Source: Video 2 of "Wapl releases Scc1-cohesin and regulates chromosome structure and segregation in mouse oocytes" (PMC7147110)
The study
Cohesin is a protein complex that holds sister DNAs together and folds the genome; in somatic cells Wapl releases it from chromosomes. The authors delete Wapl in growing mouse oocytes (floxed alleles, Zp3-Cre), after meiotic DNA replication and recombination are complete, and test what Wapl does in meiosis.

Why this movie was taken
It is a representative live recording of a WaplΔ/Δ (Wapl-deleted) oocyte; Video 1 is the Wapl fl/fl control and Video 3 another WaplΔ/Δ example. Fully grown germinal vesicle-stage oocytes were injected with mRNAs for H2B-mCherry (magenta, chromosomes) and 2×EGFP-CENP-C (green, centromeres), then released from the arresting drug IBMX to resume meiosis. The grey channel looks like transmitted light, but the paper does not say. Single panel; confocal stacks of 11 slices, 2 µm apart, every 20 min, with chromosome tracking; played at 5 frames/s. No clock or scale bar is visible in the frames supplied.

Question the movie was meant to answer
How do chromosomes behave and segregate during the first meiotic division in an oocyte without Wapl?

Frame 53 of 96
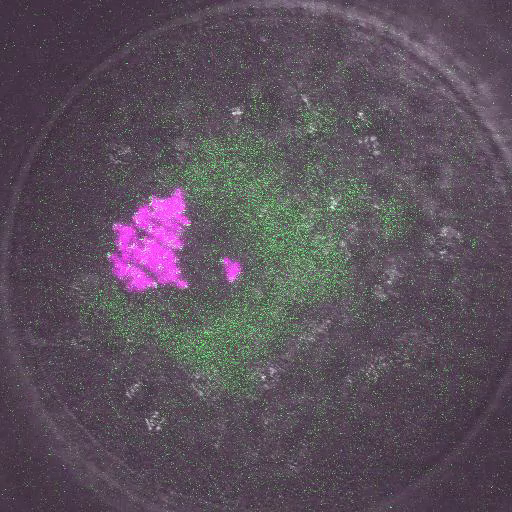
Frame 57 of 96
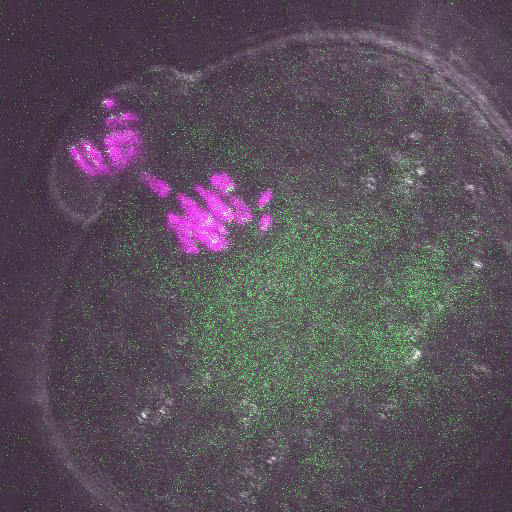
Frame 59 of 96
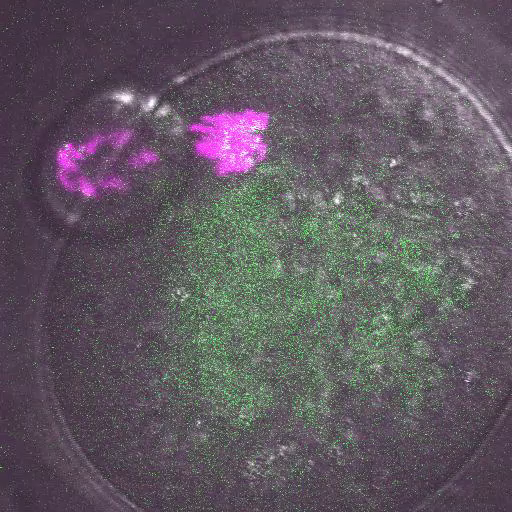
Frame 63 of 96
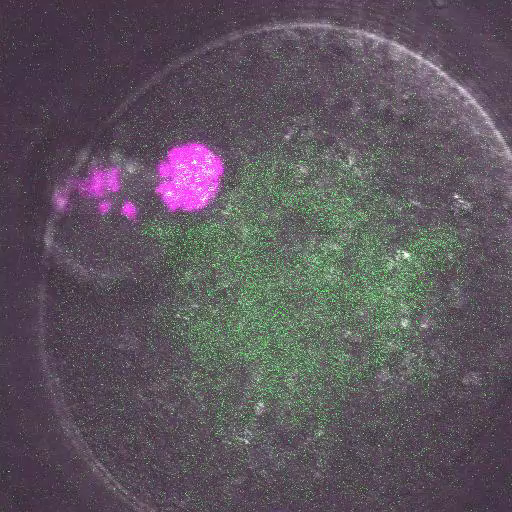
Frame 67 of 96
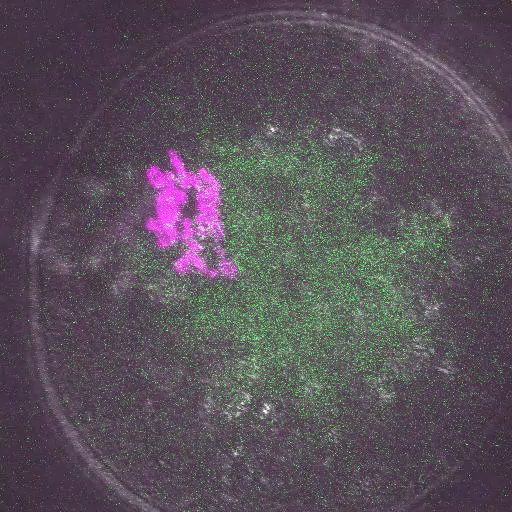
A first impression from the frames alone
A stretched laggard crosses the neck at anaphase I and clears within about 20 min. Seen: one tapered chromosome lies between the parting sets at frame 57, denser toward the oocyte and thinner and dimmer toward the polar body set; by frame 59 the gap is free of chromatin. Inference: homolog or arm links resolved late, or a merotelic attachment was corrected. Retained cohesin without Wapl could delay resolution, but the taper might only be tilt or depth. Which set received the chromosome is unknown, so it could be a missegregation event.

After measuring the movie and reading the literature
One late chromosome between the dividing chromosome sets
In one mouse egg cell lacking Wapl, one tapered chromosome lags near the forming polar body as the two chromosome sets part, and 20 minutes later the space beside the egg's set is empty; the paper already prints this frame and marks this chromosome with an arrowhead.

Three tests the story needs could not be made from this movie: which side the late chromosome joined, how its centromeres pointed, and whether cohesin held it. What follows is one body in one oocyte at one time point.

When an oocyte completes its first meiotic division, paired homologous chromosomes part, one set entering a small polar body. In this Wapl-deleted oocyte a single tapered body of chromatin sits between the parting sets at frame 57. It is real. Its displayed signal is several times local background, and gaps near background separate it from both sets. Every time point is stored twice, so frames 57 and 59 are successive samples 20 minutes apart.

The first reader's account needs one change. At frame 59 the space beside the oocyte set is empty, but a separate blob remains at the neck-facing end of the polar-body chromatin, and another at frame 61. The late chromosome may have gone to the polar body. Against this, the polar-body side does not gain signal, and the membrane beside the blob is too faint to trace.

Its nature is open. By the authors' definition it is a laggard. The taper, and a signal 2.4 to 2.9 times that of three isolated bodies, not explained by clipping, leave room for a homolog pair only just coming apart. Yet it also exceeds the unaligned body of frame 55, so these sums are poor chromosome counts. Its centromere signal is within noise, while the same measurement finds centromeres on both sets.

None of the five other movies shows a like isolated body. Two of two Wapl-deleted ones show bridges or long arms in the midzone; none of two controls or one double deletion does. These are chosen examples. The paper counts laggards in 20% of 10 control and 24% of 21 deleted oocytes, not different, and bridges only in the deletion, at 43%. That speaks against a Wapl-specific cause for lagging, though nobody counted this tapered shape.

The paper already shows the event. Fig. 1C prints this frame as 08:20 with an arrowhead beside the body, then the next two time points. Its text proposes late resolution of entangled or excess cohesin links for bridges. Reviewers asked how bridges and laggards were told apart, and the authors answered with a definition and a midzone DNA ratio. A preprint dated 2026 shows that excess cohesion drives anaphase I lagging in juvenile mouse oocytes.

Only the final side of one chromosome remains unreported, and it is unsettled. Score low.

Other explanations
1) Remnant of a stretched or unresolved homolog link, caught while breaking. For: taper, faint level of about 25 in the polar-body-side gap, signal 2.4-2.9 times isolated bodies, bridges in V3 and V6 (2 of 2). Against: both gaps fall below threshold 30; no opposite-facing CENP-C pair readable; the laggard exceeds even the unaligned body of frame 55 (31.2k), so sums are not a reliable chromosome count. About 25%, overlapping with the laggard label. 2) Late correction of a merotelic attachment: merotely is known in oocytes (PMC6680117), but no kinetochore or microtubule data bear on it here. Cannot be told. 3) An ordinary trailing arm of one set, the link hidden by tilt or depth. Against: gap of 22 toward the oocyte set. About 10%. 4) Focus, tracking or codec artefact. Against: signal many times background, same body in the printed still. Below 3%. 5) The unaligned body of frames 53-56. Against: that lay on the far side of the plate, where two bodies lie in frame 57 (inferred continuation). About 5%.

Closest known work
PMC7147110 (source; passages and figures opened): same oocyte, frame and body marked; laggards counted. What is left as new is only the final side of this one chromosome, which is not settled. PMC13192740 (passages opened; preprint dated 2026): anaphase I lagging in 92.2% of juvenile against 15.1% of young adult mouse oocytes, suppressed by weakening Rec8 cohesin or raising separase activity. Same event and excess-cohesion idea; differs in cause (age, Rec8). PMC6680117 (passages opened): laggards in mouse meiosis II, fewer than 10% missegregate; differs in division. PMC8054420 (abstract only): WAPL depletion in pig oocytes, checkpoint role.

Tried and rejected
Duplicate or spliced frames: 57 to 59 is a genuine time step. CENP-C orientation: at noise, though the same measurement finds foci on both sets. Chromatin budget to assign the side: total falls from 876k to 730k between frames 57 and 59, and the polar-body side does not gain (set plus laggard 357k at 57; 276k at 59), so it gives no support to polar-body entry; clipping and depth swamp one chromosome. Clipping as the cause of the high laggard signal: not supported. Tracing the membrane past the frame 59 blob: too faint. Central-third chromatin share: main 0.105 then 0.067; V3 0.148, 0.138; V6 0.194, 0.071; V1, V4, V5 0.000. This is my simplified form of the authors' ratio. The main 0.067 at frame 59 counts oocyte-set edge and the neck blob, so it does not show complete clearing of the interval.

